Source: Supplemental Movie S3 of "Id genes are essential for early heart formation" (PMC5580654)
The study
The authors screen for genes that control how early embryonic cells become heart progenitors, using mouse and human embryonic stem cells, frog embryos and mouse embryos. One candidate is Id1, a helix-loop-helix regulator of transcription.

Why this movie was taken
It is part of the functional testing of cells derived from stem cells stably overexpressing Id1. Progenitors were collected at day 5 of differentiation (human), used fresh or after freezing, and kept in basal medium without added cytokines until day 15. The cells are most likely from the human H9 line; the movie has no individual caption. It is a single greyscale transmitted-light view with no apparent fluorescent marker. The text gives 100 frames per second for the high-speed recordings; the file has 1000 frames. No scale bar or clock is shown.

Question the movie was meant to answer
Do the cells in this day 15 culture show any movement, and if so, where in the field and with what timing?

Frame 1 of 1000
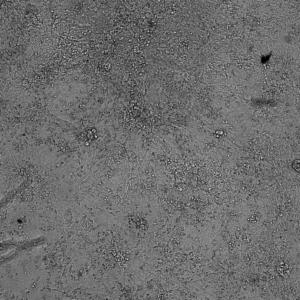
This dish holds a near-continuous sheet of cells, ten days after day 5 progenitors were placed in basal medium. They come from stem cells overexpressing Id1, a helix-loop-helix protein that lacks a DNA-binding region and is known to work by sequestering E-protein partners, so that these can no longer switch on their targets. The test is functional: with no added cytokines, have the progenitors matured into working heart muscle?

In cardiomyocytes generally, an action potential opens L-type calcium channels, the entering calcium triggers more release from the sarcoplasmic reticulum, and sarcomeres shorten. Immature human cardiomyocytes often fire spontaneously, and gap junctions pass the impulse on, so a coupled sheet should twitch together and rhythmically. Isolated beating patches would instead suggest patchy differentiation or poor coupling.

For now the cells give only a structural baseline. They form a dense, granular layer without clear borders, with thicker and thinner areas and a few bright, rounded clusters that are probably loosely attached or dying cells. Striations cannot be resolved, so neither cell identity nor contractile phase can be read from one frame. The opaque speck is probably debris or a dead cell; if stuck to the sheet, it will report passively when the cells beneath it pull.

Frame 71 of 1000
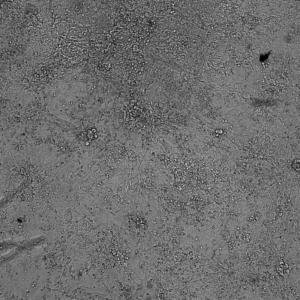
The sheet has just contracted as one connected tissue. After rest through frame 67, motion appears at frame 69 in the thick, dense end of the field only, and by 71 nearly nine tenths of the sheet has shifted. The opaque speck and its granules move farthest, toward the dense tissue, so the speck is attached; the rounded cluster below it moves about half as far, and clusters on the opposite side also shift toward the dense end. The blurred bar stays put and neighbouring areas move by different amounts, which argues against a stage jolt.

The dense area shrinks while the paler tissue between speck and cluster widens, so the speck is probably dragged by cells shortening in the dense tissue rather than by those beneath it. Stillness broken within about four frames fits an action potential releasing calcium and engaging sarcomeres; crawling would be far slower. The dense end leads by about one recorded image, which could be a spreading impulse or passive tugging. Neither calcium nor voltage is visible, and a repeat is still needed to call this a heartbeat-like cycle.

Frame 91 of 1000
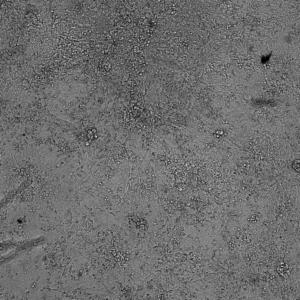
The sheet has completed its first twitch and is almost at rest. The speck, fully pulled in at frame 71, passes its resting place by 76, swings about four fifths as far the other way by 81, and has nearly returned by 91. The rounded cluster swings outward twice as far as it was pulled in. The clusters on the opposite side travel toward the middle until about 79 and then recoil, while the blurred bar stays put. The whole sheet therefore takes part.

The outward phase is not simple relaxation, which should stop at rest. While the dense tissue is still shortened by roughly 3% of its area, a second band through the middle of the sheet shrinks by about 2%, and the strip beyond the speck, stretched at first, shrinks below its resting area as the dense tissue lengthens. Uneven shortening therefore pulls tissue first one way and then the other. In other human cardiomyocyte sheets on rigid dishes, cell differences and firm adhesion make such multiphasic motion although action potentials match [PMC9299844]. SERCA and the sodium-calcium exchanger probably end the twitch; a second one is needed to show rhythm.

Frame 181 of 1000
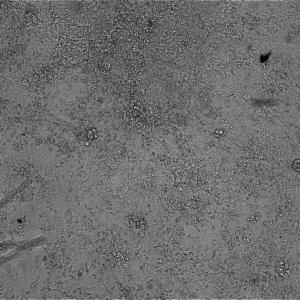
The sheet has begun a second contraction after a full rest, the repeat the earlier notes were waiting for. Every tracked part keeps its resting place through frame 179. By 181 the speck and granules are more than halfway into the same inward pull as before, toward the dense tissue, while the blurred bar stays put.

This frame catches the twitch partly developed: less than half of the sheet has moved appreciably, mostly at the dense end. The rounded cluster has moved less than half as far as the speck, and the far side has barely started. Since the far side also followed late in the first beat, its stillness here reflects timing, not absence of movement. The dense end again leads, as if the impulse arrived there first or that tissue pulled first.

The onsets are about 111 frames apart, but two beats cannot establish regularity, and the uncertain playback prevents a firm rate. In immature cardiomyocytes, such pauses are diastole: inward currents, probably including pacemaker current, and spontaneous calcium release slowly depolarise the membrane to threshold. That would fit spontaneous firing here, although neither is recorded.

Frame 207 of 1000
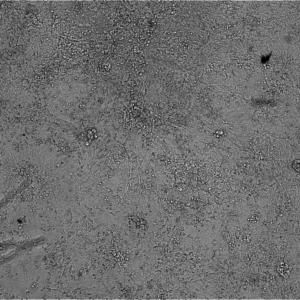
The sheet has finished its second contraction and is back at rest, completing a pair of closely matching cycles. The speck reaches its furthest inward position at frame 183, passes rest by about 188, is furthest outward at 193 and has settled by 207. The rounded cluster is pulled in less than the speck but swings out slightly farther, the opposite clusters move toward the middle until about 190, and the blurred bar stays put.

The outward swing is unlikely to be elastic ringing. It lasts about twice as long as the inward pull, reaches most of its size, and is followed by no second inward swing, whereas a damped spring would give equal, shrinking half-cycles. Tissue beyond the speck instead shrinks below its resting area as the dense region relaxes, so cells there probably shorten late, although heterogeneous strength could contribute as well as conduction delay through gap junctions.

The twitches repeat 111 frames apart with nearly the same path and size, as expected if one calcium release and removal cycle drives each beat. A third beat is still needed to test regularity.

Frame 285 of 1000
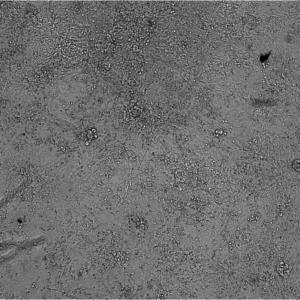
The sheet has fired a third contraction, so repeated beating is no longer coincidental. All tracked tissue keeps its resting position from frame 207 through 281. At 283 only the dense end has begun to move; by 285 the speck and its granules are well into the inward pull, the rounded cluster has moved about two fifths as far, and more than half of the sheet is displaced, while the blurred bar stays put. The far side is only just starting, as at the same stage of earlier beats.

This onset comes about 104 frames after the second, against 111 before. The spacing is rhythmic but slightly shorter. It fits one dominant pacemaking site repeatedly reaching threshold; several uncoupled sites would more likely give irregular or mixed displacements. No stimulation is described, so the rhythm is probably intrinsic. Together with the long rest, this favours cardiomyocytes, although only sarcomere or other marker staining could confirm their identity.

The dense end has now led all three beats, so the impulse may enter the field from that side, but its actual origin could lie outside the view.

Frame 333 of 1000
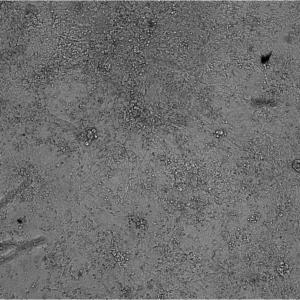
The sheet has run through the rest of its third twitch and is now resting between beats. The speck is furthest inward at frame 287, passes rest near 291, swings outward to 297 and settles by about 309; it then stays still through 333. The rounded cluster swings outward slightly farther than the speck, the clusters on the opposite side move toward the middle and return, and the blurred bar stays put. The outward swing is as large as after the first two beats, so late pulling by other cells remains a regular part of the twitch.

The inward pull lasts about 8 frames and all visible motion about 26, in a cycle of roughly 104 frames. Those proportions do not depend on the uncertain playback rate. A short twitch and long quiet phase suggest that calcium is cleared quickly enough, probably by SERCA and the sodium-calcium exchanger, for the cells to rest fully before the next impulse. The pause would then be set by slow depolarisation to threshold rather than by slow relaxation, although neither is measured.

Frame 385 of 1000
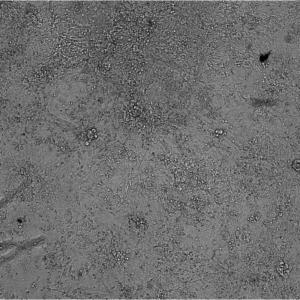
The sheet has fired a fourth contraction after another full diastole. The tissue keeps its resting position through frame 381, motion begins at the dense end at 383, and by 385 more than four fifths of the sheet is displaced. The speck is at its furthest inward position, the rounded cluster has moved a little under half as far in a broadly similar direction, and clusters on the opposite side have shifted slightly toward the dense end. The blurred bar stays put.

The onset comes about 100 frames after the third, following intervals of 111 and 104. One intrinsic pacemaker probably still drives the sheet, but it reaches threshold a little sooner each time; a faster diastolic depolarisation or calcium release could do this.

The pull again points toward the dense tissue, which shrinks while the paler tissue next to it widens. That makes active shortening there and passive stretch around it the likelier reading, since tissue under a purely external tug should not shrink. The movement map does not show which cells have raised calcium.

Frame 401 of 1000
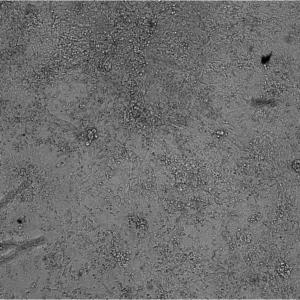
The sheet is late in its fourth twitch and still recovering. The speck, fully inward at frame 385, passes rest near 391, is furthest outward at about 397, and has come back more than halfway by 401. The rounded cluster follows the same course and swings out slightly farther, and the clusters on the opposite side have moved toward the middle and are now returning, while the blurred bar stays put. The inward pull lasts about 8 frames, as in the earlier beats, so calcium removal probably keeps the same pace.

The return to rest from the outward side is large, not a slight rebound. Viscosity and attachment to the dish should strongly damp inertial swinging at this scale, so an elastic overshoot is unlikely. More plausibly, cells nearer the edge and in a band through the middle are still shortened as the dense tissue relaxes; they hold the markers outward, then let go. Different calcium levels, strength or adhesion between cells could produce this, as could delayed conduction through gap junctions; displacement cannot separate them.

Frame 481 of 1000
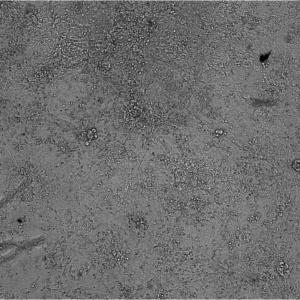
The sheet has fired a fifth contraction after another long diastole. The speck finishes returning by about frame 409, and all tracked tissue then stays at rest through 477. Motion appears at the dense end at 479; by 481 the speck and granules are fully pulled in, while the blurred bar stays put. The interval is about 96 frames, after 111, 104 and 100, so the rhythm is quickening gradually. No twitch appears during the pause, which supports one dominant pacemaking site.

The faint patch on the inner side of the speck moves with it, the rounded cluster moves less but roughly in parallel, and clusters on the opposite side have already shifted slightly toward the dense end. Most of the sheet is displaced, probably because shortening cells in the dense region draw their neighbours after them. The repeated return to one resting position suggests that elastic attachments restore the tissue's length once cross-bridges detach.

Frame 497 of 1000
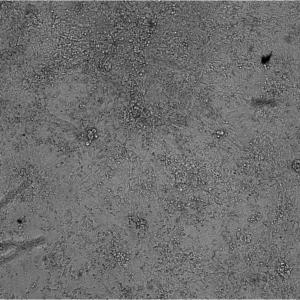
The sheet is nearing the end of its fifth twitch. The pull is already easing by frame 484; the speck and its granules pass rest near 487, are furthest outward around 493, and are still outward at 497, about two thirds of the way back. The rounded cluster does the same with a slightly larger outward swing, and clusters on the opposite side travel toward the middle until about 489 and then recoil, while the blurred bar stays put. The twitch therefore keeps the timing it had in the first four beats although the pause before it was shorter.

This outward phase has now followed all five beats at nearly the same size, so it is a real part of the cycle. Cells shortening late near the edge would explain it, since the strip beyond the speck shrinks below its resting area as the dense tissue relaxes. Whether the impulse reaches those cells late, or they are simply overpowered at first by stronger neighbours, cannot be told from movement. Cross-bridges detaching as calcium falls would then let stretched attachments restore length.

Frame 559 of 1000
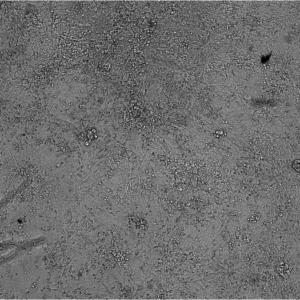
The sheet finishes settling after its fifth beat and goes into another long diastole. The speck, still outward at frame 497, and the rounded cluster move back together and are essentially at rest by 507, where they stay through 559. The outward phase therefore ends smoothly in a stable position with no second inward swing, which is how tissue behaves when late-shortening cells let go, not when it rings.

Visible movement in this beat lasts about 26 to 28 frames in a cycle that has lately been 96 frames long, leaving at least 52 quiet frames so far.

In resting cardiomyocytes, low calcium lets troponin and tropomyosin block myosin binding, while calcium channels recover from inactivation and the membrane drifts toward threshold. That probably underlies this stillness. No extra beat of any size appears anywhere in the sheet, as expected if one pacemaking site dominates.

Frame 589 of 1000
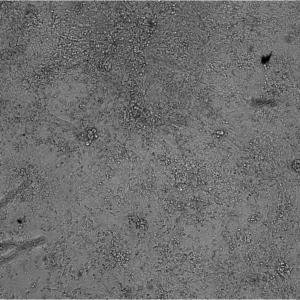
The sheet has fired a sixth contraction and is already well into its recovery. The tissue is at rest through frame 569, motion starts at the dense end at 571, and the speck is fully inward by 573. It passes rest near 578, is furthest outward at 583 and has come more than halfway back by 589; the rounded cluster follows, swinging out slightly farther, and the blurred bar stays put. The inward pull again takes about 8 frames, so calcium release and cross-bridge attachment are probably brief compared with diastole.

Recoil should stop near rest, so the outward swing again points to other cells, probably nearer the edge, still shortening as the dense tissue lets go.

This onset comes about 92 frames after the fifth, continuing the run of 111, 104, 100 and 96. The twitch has kept its duration while the pause has shortened, so uneven playback is a poor explanation: it should have squeezed both. The pacemaker is more likely reaching threshold sooner, through stronger inward current or faster calcium cycling, although neither is measured.

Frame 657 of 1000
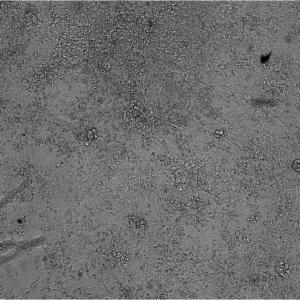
The sheet finishes recovering from its sixth contraction, rests through a full diastole, and is starting its seventh beat. The speck and rounded cluster, still outward at frame 589, have settled by about 599 and stay still through 655, with no inward overshoot. Whatever pulled them outward has let go, and the tissue's elastic attachments probably hold them at their usual resting position.

At 657 the dense end has begun to move and the speck is about a quarter of the way into its inward pull; the rounded cluster has hardly shifted and the blurred bar stays put. The next impulse has therefore just arrived, and the dense end leads once more.

The onset comes about 86 frames after the sixth, shorter again than the 92 before. Visible movement in the sixth beat lasted about 26 frames, as in earlier beats, so the time is being taken from diastole. Faster diastolic depolarisation would fit, whereas warming, which raises the beating rate of human stem cell-derived cardiomyocytes [PMC10098744], should probably also speed the twitch.

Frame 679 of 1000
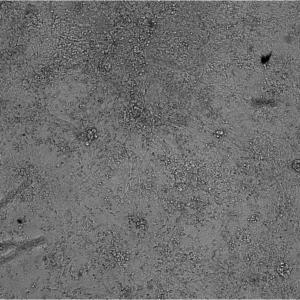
The sheet has carried its seventh contraction almost to completion. The pull that began at frame 657 brings the speck and granules fully inward by 659, as far as in any earlier beat. They pass rest near 664, are furthest outward at 669 and have nearly returned by 679, while the blurred bar stays put. The rounded cluster moves in step, with a smaller inward and slightly larger outward swing, and clusters on the opposite side go toward the middle until about 667 and recoil.

At 679 both speck and cluster lie slightly outward of rest, so the different parts of the sheet are recovering together. The inward pull again takes about 8 frames, and the outward swing is as large as before, as expected if the same cells pull early and late in every beat.

The shorter diastole before this beat has not weakened the twitch. Calcium channels and the sarcoplasmic reticulum have therefore probably recovered fully by the time the membrane reaches threshold, and the pacemaker can quicken without costing contraction, at least over this range.

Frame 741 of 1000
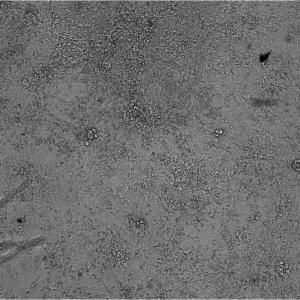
The sheet has fired an eighth contraction after a shorter diastole. The speck and cluster finish their small return by about frame 685 and then hold still through 737. Motion begins at the dense end at 739, and by 741 the speck and its granules are fully pulled in, while the blurred bar stays put. The rounded cluster shifts about half as far in a similar direction, and the opposite clusters have begun to move toward the dense end, so most of the sheet is drawn toward shortening cells there.

This onset comes about 83 frames after the seventh, against 111 between the first two beats. The seventh twitch lasted as long as the first to within a few percent, so the whole quickening has come out of the pause. That separates the explanations: uneven playback should compress the twitch too, and warming probably would, whereas a pacemaker depolarising faster in diastole shortens mainly the pause. Stronger inward current or faster calcium cycling could provide this, though neither is measured.

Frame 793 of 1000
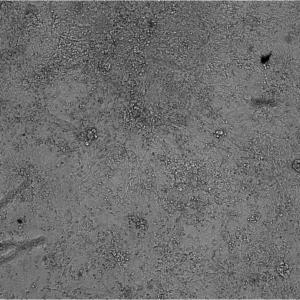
The sheet has recovered from its eighth contraction and is resting in diastole. Between frames 741 and 753 the speck, its granules and the rounded cluster swing from fully inward to well beyond rest, the speck by about four fifths of the inward pull and the cluster by twice its own. Clusters on the opposite side move toward the middle until about 749 and recoil. All are back by about 767 and hold still through 793, while the blurred bar stays put. The outward swing has therefore recurred at full size, consistent with late-shortening cells pulling and then letting go.

This swing comes about 83 frames after the seventh one, matching the onset spacing. Visible movement lasts about 26 frames, the same as in earlier beats, so only diastole has shortened. That fits a faster pacemaker better than faster playback or general warming.

No ninth beat appears by 793, 54 frames after the eighth began; the membrane is probably still depolarising toward threshold.

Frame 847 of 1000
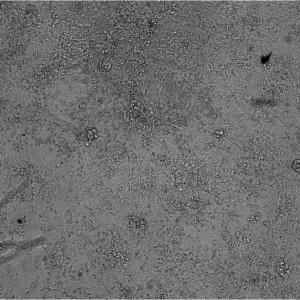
The sheet has fired a ninth beat and almost recovered. The tissue rests through frame 821; motion appears at the dense end at 823, and the speck is fully inward by 825, as far as in any beat. It passes rest near 830, is furthest outward at 835 and has nearly returned by 847. At 829 the speck is still inward while the rounded cluster is already outward and the opposite clusters have moved toward the middle, so different parts of the sheet pass rest at different moments. The blurred bar stays put.

That spread repeats an ordered sequence: the dense tissue shortens first, a band through the middle follows about one or two recorded images later, and the strip beyond the speck shrinks last. A spreading impulse could set the order, but so could stronger cells overpowering weaker ones that were excited at the same time.

The onset comes about 83 frames after the eighth, the same as the interval before, so the quickening has levelled off. The pacemaker's time to threshold is probably steady for now, and a continuing rise in temperature is less likely.

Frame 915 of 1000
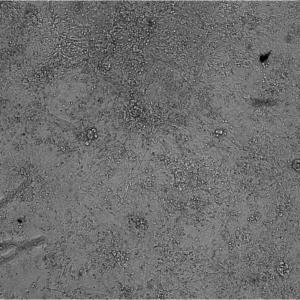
The sheet has fired a tenth contraction after another quiet diastole. The tissue is fully at rest from about frame 851 through 911. Motion barely shows at 913, again at the dense end, and by 915 the speck, its granules and the faint patch beside it are strongly pulled inward together. The rounded cluster has moved less than half as far, clusters on the opposite side have shifted slightly toward the dense end, and the blurred bar stays put.

The interval is about 91 frames, longer than the 83 of the previous two. The last four average about 86, against 103 for the first four, so the pacemaker is still faster than at the start, but it has slowed a little rather than holding one new rate. Small beat-to-beat changes in diastolic current or calcium release are usual in cardiomyocytes and could do this. A reversal is hard to explain by steady warming alone.

That every beat moves the same tissue the same way suggests a stable contraction pattern, whatever sets the rate.

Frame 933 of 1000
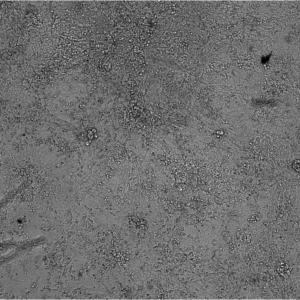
The tenth contraction is in recovery, its inward pull having given way to the outward pull seen in every beat. The speck is furthest inward near frame 917, passes rest at 921, reaches its outermost position at 927 and is already falling back at 929; by 933 about three quarters of that excursion is gone. The rounded cluster follows the same course with a slightly larger outward swing, the opposite clusters move toward the middle until about 923, and the blurred bar stays put.

The outward peak is smooth and brief, not a hold, but the tissue spends roughly twice as long outward as inward and shows no second inward swing. Damped recoil would give shrinking, equal half-cycles, so cells still shortening elsewhere remain the better explanation. The strip beyond the speck shrinks below its resting area while the dense tissue lengthens again, which puts some of those cells near the edge. Conduction delay or unequal strength could set their timing.

The twitch lasts as long as in the first beat, so the changing rhythm still comes from the pause.

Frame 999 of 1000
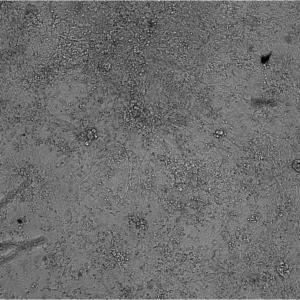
The sheet has settled after its tenth contraction and ends the recording in diastole. The speck and its granules, slightly outward of rest at frame 933, slip back by about 941, and no part of the sheet shows movement through 999. Late-shortening cells have probably let go, while low calcium keeps cross-bridges blocked and the membrane drifts toward threshold.

No eleventh beat is evident 86 frames after the tenth began. The last interval was 91, so the next is due rather than missed, and a return to the fastest spacing of 83 is excluded.

Overall, this culture beats repeatedly without described stimulation, with brief twitches of constant length and longer pauses that shorten and then lengthen slightly, as expected of coupled, spontaneously firing cardiomyocytes. The whole field moves in each beat: the dense tissue and a band through the middle shrink, while paler tissue between them is stretched. Without a control or markers, this movie cannot attribute the beating to Id1.

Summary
This day 15 sheet behaves like a spontaneously firing, coupled heart-muscle culture. It beat ten times, with onsets near frames 69, 180, 283, 383, 479, 571, 656, 739, 822 and 913. Each beat follows nearly the same path. Motion appears first at the dense end of the field and spreads over most of the sheet within about two recorded images. The speck's tissue is pulled toward the dense region for about 8 frames, swings beyond rest by about four fifths as much, and settles about 24 to 28 frames after onset. The dense tissue shrinks by about 3% in area and a band through the middle by about 2%, while paler tissue between is stretched. Intervals run 111, 104, 100, 96, 92, 86, 83, 83 and 91 frames. The twitch keeps its length throughout, so only the pause changes.

In cardiomyocytes generally, pacemaker currents and spontaneous calcium release bring the membrane to threshold; calcium entry and release then engage sarcomeres, gap junctions spread the impulse, and SERCA and the sodium-calcium exchanger end the twitch. That machinery probably operates here, but neither calcium nor voltage is recorded. The tissue at frame 999 lies almost where it lay at frame 1, so its deformation is largely elastic and reversible.

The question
Yes, the cells move, in repeated brief twitches. Frames 1 and 999 show rest, 71 and 741 the inward pull, and 81 and 835 the late outward position. Neighbouring regions move in different directions while the blurred bar stays put, which rules out stage motion. About 95% of the field moves in each beat. The speck's side and the dense end move most; the rounded cluster and the clusters on the opposite side move clearly too, the latter toward the middle and slightly later. The timing is rhythmic, 83 to 111 frames between beats.

The answer is clear for movement, its extent and its rhythm in frames. Which cells shorten actively is only partly answered: tissue that shrinks probably contracts and tissue that widens is probably stretched, but movement alone cannot prove it. The real rate is unknown because playback is uncertain. Without a control, the beating cannot be attributed to Id1.

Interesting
1. *Two-phase displacement.* After the inward pull the tissue swings beyond rest in all ten beats, for about twice as long and with no second inward swing, which argues against ringing. The strip beyond the speck is stretched first and shrinks last. Conduction delay could cause this; so could unequal cell strength and firm adhesion, as in human cardiomyocyte sheets on rigid dishes, where multiphasic motion occurs despite matching action potentials [PMC9299844]. Recurrence: sure; cause: unsure. Test with voltage or calcium mapping, partial gap-junction block and the same cells on a soft gel.

2. *Changing rhythm with a constant twitch.* The interval shortens steadily over the first eight beats, levels off, then lengthens. Because the twitch does not shorten, uneven playback is unlikely and warming less likely than a change in diastolic depolarisation. The change is sure; its cause is unsure. Test with timestamped, temperature-controlled recordings, then ivabradine or ryanodine to separate pacemaker current from calcium cycling.

3. *Shortening and stretched zones, led by the dense end.* Dense tissue shrinks and paler tissue widens in every beat. Dense areas may hold more or stronger cardiomyocytes, and paler ones non-muscle or weaker cells. The early start at the dense end could be a spreading impulse or simply stronger pull; in another human sheet, the order of contraction did not follow the order of excitation [PMC7511828]. Pattern: fairly sure; cell identity: low confidence. Test with calcium imaging, then troponin T and connexin 43 staining of the same field.

